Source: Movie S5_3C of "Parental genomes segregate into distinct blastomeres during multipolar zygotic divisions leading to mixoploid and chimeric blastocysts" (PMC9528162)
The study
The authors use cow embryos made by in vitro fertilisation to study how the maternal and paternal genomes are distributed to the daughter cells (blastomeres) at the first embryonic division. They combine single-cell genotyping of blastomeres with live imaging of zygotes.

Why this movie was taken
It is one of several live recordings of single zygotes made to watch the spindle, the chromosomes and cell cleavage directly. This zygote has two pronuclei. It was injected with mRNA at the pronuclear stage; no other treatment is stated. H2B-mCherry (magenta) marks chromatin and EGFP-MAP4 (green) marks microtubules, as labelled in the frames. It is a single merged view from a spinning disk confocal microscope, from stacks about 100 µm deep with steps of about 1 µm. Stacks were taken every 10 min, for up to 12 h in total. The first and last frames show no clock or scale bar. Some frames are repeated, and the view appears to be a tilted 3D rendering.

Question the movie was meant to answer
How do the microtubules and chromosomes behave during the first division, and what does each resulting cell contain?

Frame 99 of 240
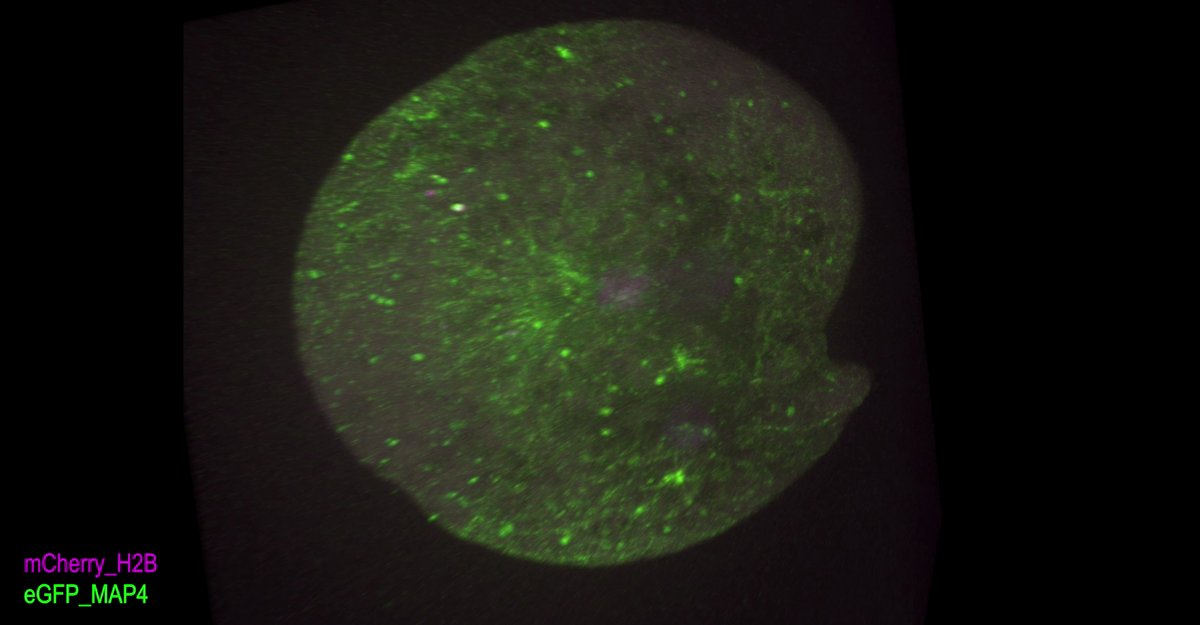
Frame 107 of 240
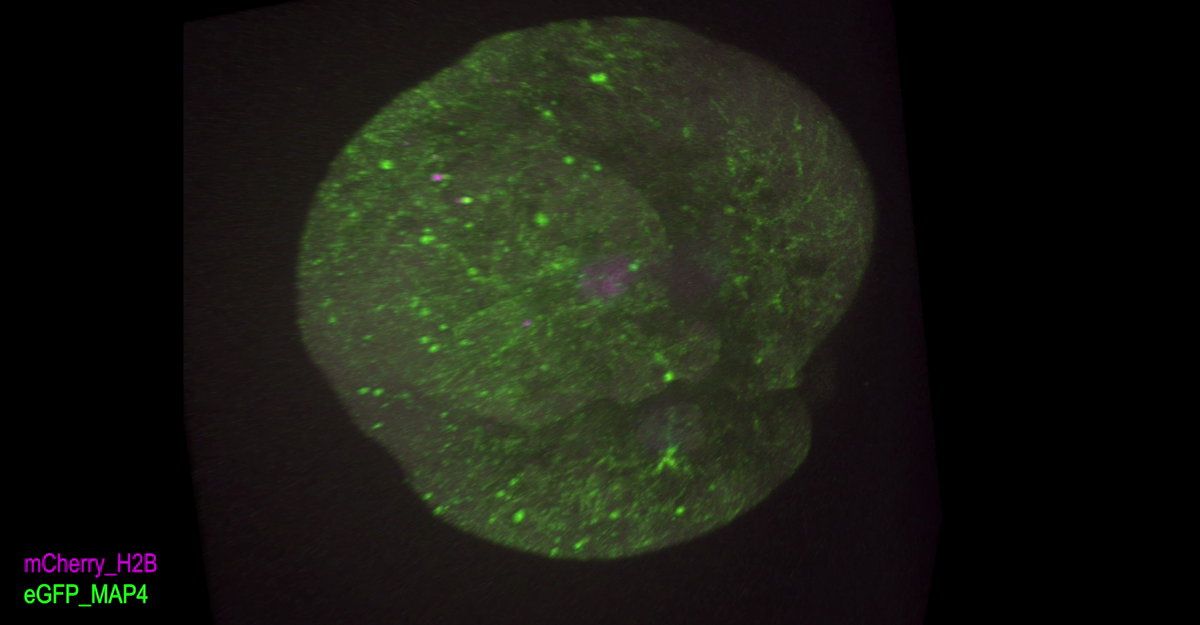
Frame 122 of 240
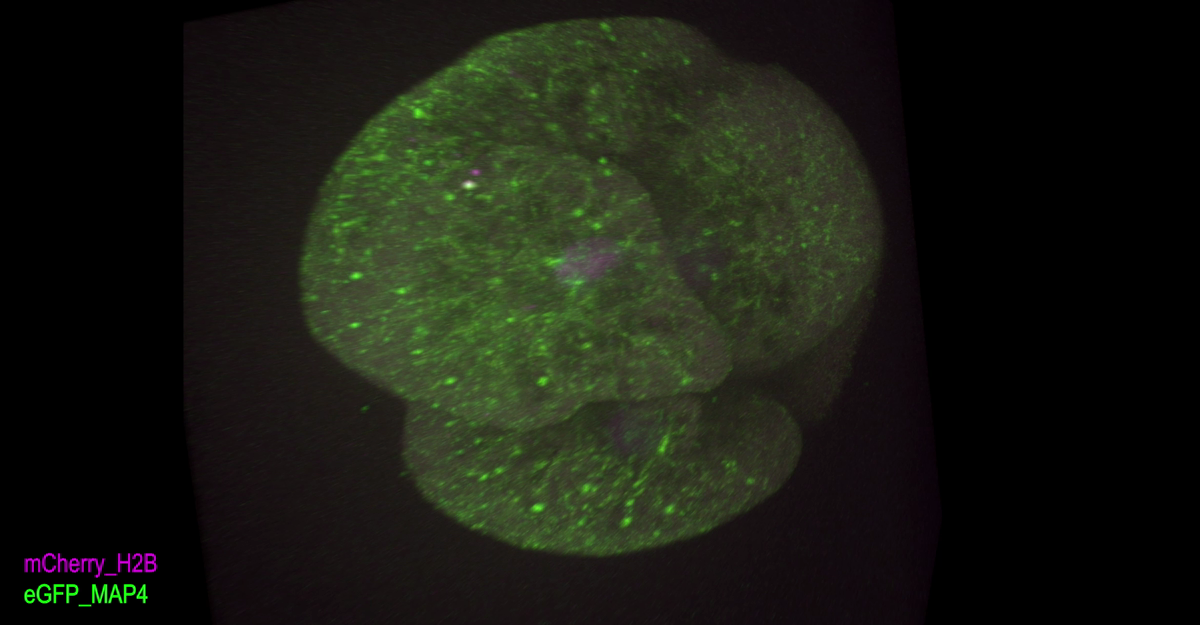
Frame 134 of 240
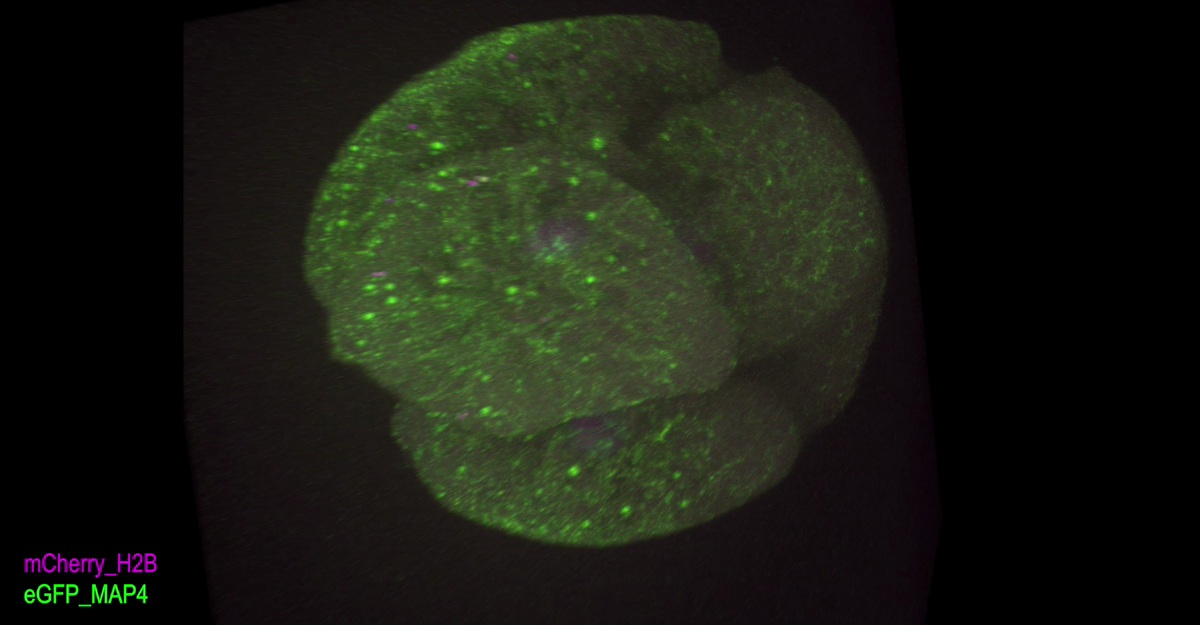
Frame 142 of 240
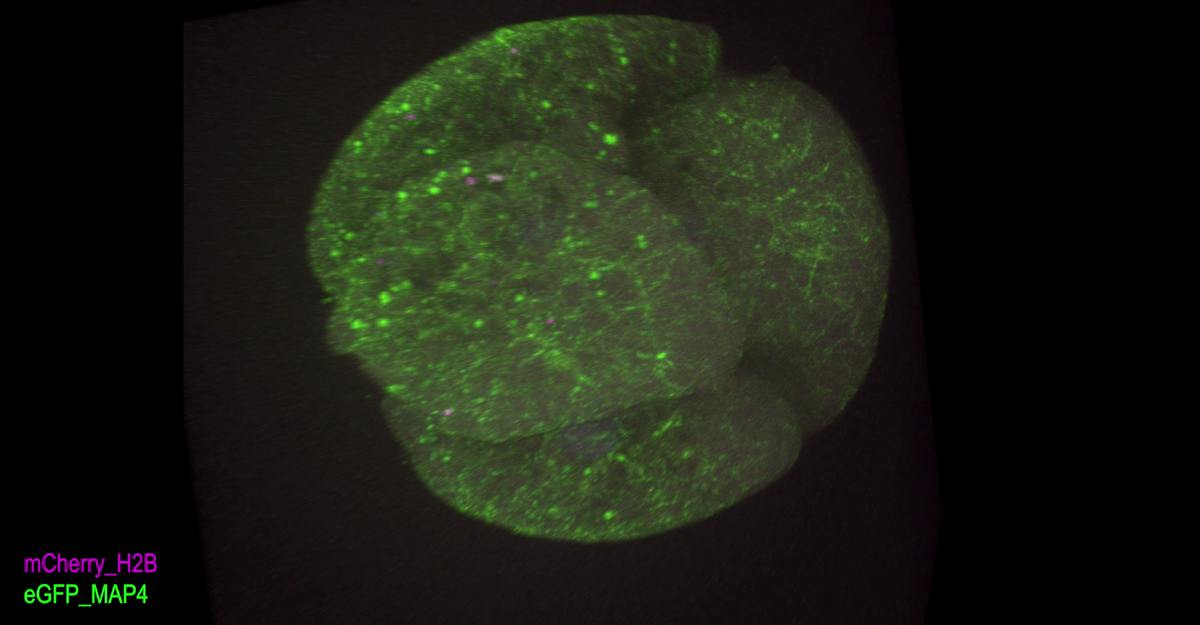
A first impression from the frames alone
One zygote cleaves directly into a binucleate, a mononucleate and an apparently anucleate cell. Seen: several borders appear within about two imaging steps (frames 99-107). The embryo ends with two touching H2B-marked nuclei in one cell, one in another and none visible in the third. The number of nuclei equals the number of condensed chromatin groups seen in mitosis, so no group visibly doubled. Inference: furrows may have parcelled out unsegregated chromatin groups, so each nucleus might hold replicated, unseparated chromosomes. Depth could hide chromatin in the third cell.

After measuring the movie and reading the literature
Cow zygote splits straight into three unequal cells
One cow zygote whose two parental chromosome sets never came together divided straight into a cell with two visible nuclei, a cell with one and a cell with none visible, as the source paper already reports; at least one of the sets separated beforehand, and the movie alone cannot prove that the third cell is empty.

What cannot be tested comes first: this movie is one projected view of one zygote, so DNA content, parental identity and true emptiness of a cell are out of reach.

The final picture described by the first reader is real. The file contains about 41 time points, each repeated six times. Borders appear over frames 98-116, and the embryo ends with two touching nuclei in the right cell, one in the bottom cell and none visible in the left cell. No nucleus was found in the left cell in 17 of 17 time points, although its blob score slightly exceeds that of a nucleus-free region in seven of them. A nucleus as bright as the bottom one would have been detected; one several times fainter would not.

The inference drawn from it fails as stated. It rested on the claim that no chromatin group doubled. There are two groups before the split, and one of the two visibly divides: one clump at frames 27-33, two clumps 37 px apart at frame 38 and 49 px apart at frame 44, within a lengthening microtubule body. This is anaphase. For the lower group only one product is ever seen. Microtubule foci on either side of it suggest a steeply tilted spindle with the other product out of sight, but that is inference.

One caution applies to the 'anuclear' label. The left product of the upper anaphase lies within the outline of the future left cell at frames 104-140, then fades. Its sister also vanishes at frames 134-146, and a nucleus appears in its place at frame 152. The view can thus hide a nucleus for about half an hour. I favour the lost product returning as the dim neighbour of the large nucleus at frame 188, but a search along that path found no track, so the link is not shown.

The source paper already reports this embryo: two private, perpendicular spindles, one anuclear, one mononucleated mono-parental and one multinucleated biparental cell, with failed cytokinesis of one spindle. Fig. 3C draws four telophase masses and three nuclei in the multinucleate cell; I resolve three and two. Among four other movies, one also forms a cell with no visible nucleus; a normal zygote gives two mononucleate cells, and two 3PN zygotes leave chromatin in every cell. Earlier work described functional distant dual spindles in bovine zygotes and cited mouse work linking misaligned spindles to binucleate cells and direct cleavage.

The observation is largely correct and already published; the proposed mechanism is contradicted for one of the two groups and untested for the other.

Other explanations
1. First reader's reading: furrows parcelled out unsegregated groups, so each nucleus holds replicated, unseparated chromosomes. Against: the upper group splits from one peak to two between frames 33 and 38. For: the lower group gives only one resolved product, so it remains possible for that group. As stated about 3%; lower group only about 15%.
2. The 'anuclear' cell hides a nucleus. For: the left product was last seen within its outline; its sister was hidden for about three time points; a search along the straight path from its last position to the neighbour nucleus found no moving body at frames 146-176, only granule-like peaks near the upper edge of the search window, so the alternative that it became the neighbour is not shown; a slight late excess in the left cell. Against: no nucleus in 17 of 17 time points, and one as bright as the bottom nucleus would be detected. The path search is weak: a disc of 8 counts scored only 5.4-6.7, near the null of up to 5.2. About 20%.
3. Three pronuclei from the start, two of them touching. For: two clumps suddenly lie inside one MAP4 body. Against: one clump for the first six time points, then two, then two growing nuclei. About 5%.
4. The second nucleus of the binucleate cell came by furrow regression between the upper lobe and the right cell. For: borders present at frames 140-176 are lost by about frame 194. Against: the lobe may have slid behind; not measured. About 40%, compatible with the best explanation.

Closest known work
Nearest: PMC9528162 (source, opened, passages): same embryo, same outcome, same anuclear call; differs from the finding in stating that the genomes did segregate. Nothing of the finding itself is left as new; what remains is only a caution about how far this rendering supports the anuclear call and the four-mass drawing.
PMC8563290 (opened, passages): dual spindles in bovine zygotes, distant in 19% and functional in anaphase; it cites mouse work in which misaligned dual spindles give binucleated blastomeres or direct cleavage to three or four cells. Same mechanism, different embryos.
PMC11199590 (opened, passages): first mitosis in live human zygotes, five with multipolar segregation, one of them with direct cleavage, and multinucleation. Same class of event, different species.
PMC5982554 (not opened; abstract opening only): human blastomeres with no apparent nucleus and lower blastocyst formation.

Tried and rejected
Unmixing H2B by subtracting scaled green: useful for tracking but with a strong regional background. Comparing DNA content from projected intensity: rejected, because the neighbour nucleus rises from 49k to 251k units between frames 206 and 240 as it comes into view, so intensity tracks depth and occlusion. Linking the lost left product to the neighbour nucleus by a path search: failed, no track found at frames 146-176 and sensitivity was low. Three pronuclei: judged unlikely from the one-to-two split. A MAP4-rich ring near the edge of the left cell at frames 206-230 was examined as a nuclear outline; no H2B body was visible there. The dimming at frames 185-190 was treated as an exposure artefact.

